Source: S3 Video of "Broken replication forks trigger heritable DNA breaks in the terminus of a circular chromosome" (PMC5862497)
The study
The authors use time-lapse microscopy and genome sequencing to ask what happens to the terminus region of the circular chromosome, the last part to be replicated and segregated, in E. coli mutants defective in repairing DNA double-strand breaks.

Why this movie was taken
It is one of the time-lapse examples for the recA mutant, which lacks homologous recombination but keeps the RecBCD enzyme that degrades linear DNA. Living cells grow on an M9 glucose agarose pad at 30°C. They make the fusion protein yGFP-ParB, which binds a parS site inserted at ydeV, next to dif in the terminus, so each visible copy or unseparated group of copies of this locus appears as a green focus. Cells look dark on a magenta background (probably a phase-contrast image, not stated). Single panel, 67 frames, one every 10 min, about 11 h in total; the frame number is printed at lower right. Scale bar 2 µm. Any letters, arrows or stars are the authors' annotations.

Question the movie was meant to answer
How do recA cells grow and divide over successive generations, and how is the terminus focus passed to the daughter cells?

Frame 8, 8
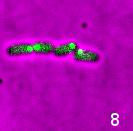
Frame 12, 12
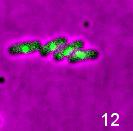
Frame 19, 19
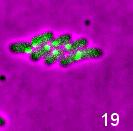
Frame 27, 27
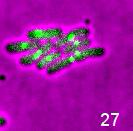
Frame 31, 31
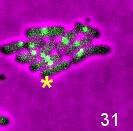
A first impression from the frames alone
At both failures the old-pole daughter keeps the terminus and the newer-pole daughter loses it and arrests. Seen: the rightmost pole of the branch is the oldest pole, present before frame 8. At frames 29-31 the daughter holding this pole keeps a focus, while the daughter whose outer pole formed around frame 8 loses it. At frames 46-50 the old-pole daughter again keeps the only focus, and the daughter whose outer pole formed around frame 31 has none. In both cases the loser also looks like the shorter half. The notes call the branch heritable but do not mention this polarity. Inference: a damaged template may stay anchored in the old-pole half while its copy is cut each time, so the lesion would follow the old pole like a stem line. With two events, the second repeats the first's polarity by chance half the time.

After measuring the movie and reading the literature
Terminus loss shows no strict pole rule
In this movie the daughter with the older end kept the marked chromosome region at both of two failed divisions, but in three other movies of related mutants the losing side switches between generations within a lineage, and the same group had already reported no old-pole or new-pole bias in recB cells.

When E. coli cannot repair a broken chromosome, one daughter sometimes loses the terminus at division, and the cell that kept it often repeats the loss in the next generation. The first reader noticed that in this recA movie the daughter with the older pole kept the terminus both times, and suggested that a damaged template stays with the old pole.

Two tests that this idea needs could not be run: a large recA count and a marker for which chromosome copy is kept. The test that could be run came out against a strict rule.

The observation itself is correct, in 2 of 2 losses of one lineage. The right-edge cell is born at frames 7-8, keeps its outer pole, and divides at frame 31 and about frame 50. Both times two foci are visible beforehand and only the old-pole daughter has one afterwards: peak about 240 against at most about 135 at frame 31, then 160-225 against 60 or less. A weak signal of 168 and 149 in loser 1 at frames 33 and 36 is below focus level but unexplained. The losers are the smaller halves (about 0.43 and 0.42) and do not lengthen over frames 33-48 and 51-67.

In the other movies the side is not fixed. In recB (S1) one lineage loses from the old-pole daughter, then the newer, then the old. In recA recD (S4) a lineage loses on the newer side at 31 and the old side at 38. In recB (S5) the order is newer, old, newer. Over six movies the newer-pole daughter loses 12 of 19 times (p = 0.36), and 5 of 8 consecutive pairs switch. Dropping five weaker scores leaves 9 to 5, with all five switches kept.

Against my reading, the count leans toward the newer pole, all three scorable recA losses fit the first reader, and every switch is in another genotype. So a strict rule is excluded for recB and recA recD in these movies, while recA is undecided. Length is also not cleanly separable from pole age in this movie; in S2 and S4 the losing daughter is near half the mother (0.45-0.53).

The source paper reports both losses but not pole age in the text and figures read. The same group's earlier recB paper says that no bias toward the old or new pole was seen (PMC5638614). A weak preference remains possible, since older template strands go to the old pole in about 70% of wild-type cells (PMC8379921); the link to this process is my inference. The best-supported reading is coincidence within a known phenomenon, with cause untested.

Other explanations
1. Strict old-pole anchoring in all these mutants (under 2%). For: S3 and S2, 3 of 3. Against: 7 of 19 losses are on the old-pole side and 5 of 8 pairs switch.
2. Weak bias of about 60-70% toward keeping the circle at the old pole (about 12%). For: 12 of 19 leans this way and the CI (0.38-0.84) includes 0.7; ancestral strands stay at the older pole in about 70% of wild-type cells (PMC8379921), and the Fig 2 model keeps the oldest strand in the circle (the combination is my inference). Against: PMC5638614 reports no bias in recB.
3. recA-only polarity (about 6%), for example through RecBCD degrading the tail. For: 3 of 3. Against: only 2 lineages; no direct evidence. Not testable here.
4. The shorter half loses. For: 2 of 2 in S3 (loser about 0.43 and 0.42); in S2 and S4, 3 of 6 by-eye loser fractions are also under half (0.45, 0.47, 0.48). Against: the other three are 0.50, 0.52, 0.53, so all six are near equal within by-eye error. Not measured in S1, S5, S6. Rejected as a general rule only weakly; pole and length cannot be separated in S3.
5. Wrong lineage or pole assignment. Unlikely in S3 (edge cell); possible for the five weak scores listed.

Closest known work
PMC5638614 (passages opened): nearest. Same group, same focus assay, recB: "Although the production of focus-less cells was asymmetrical and hereditary, we did not observe any bias toward the old or new pole." Same question, answered no. Differs: recB rather than recA, and the passage gives no count. What is left as new: only whether recA differs, which 3 events cannot decide.
PMC5862497 (source, passages opened): same events and model, no pole analysis found.
PMC8379921 (passages opened): older template strand kept at the old pole in about 70% of cells; anucleate mukB cells arise at the newer pole in 74%. Similar polarity, different cause.
PMC11578582 and PMC6792439 (not opened; abstract openings): old-pole ageing in E. coli, not DNA loss.

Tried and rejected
Pooled pole-age tally over six movies: 12 newer to 7 old of 19, not significant (p = 0.36). Pair persistence: 3 same, 5 switch of 8. Daughter length as a general cause: not supported by six by-eye estimates in S2 and S4 (0.45-0.53), not measured elsewhere. Not scored: S1 frame 7 and S2 frame 12 (parent poles unknown), S1 frame 34 left, S1 frame 44 (two stars), S5 frames 49, 51 inner and 56, S6 losses from frame 33; the recA recB panel of Fig 4A (frames skipped). Scoring was by one observer, by eye and not blind.

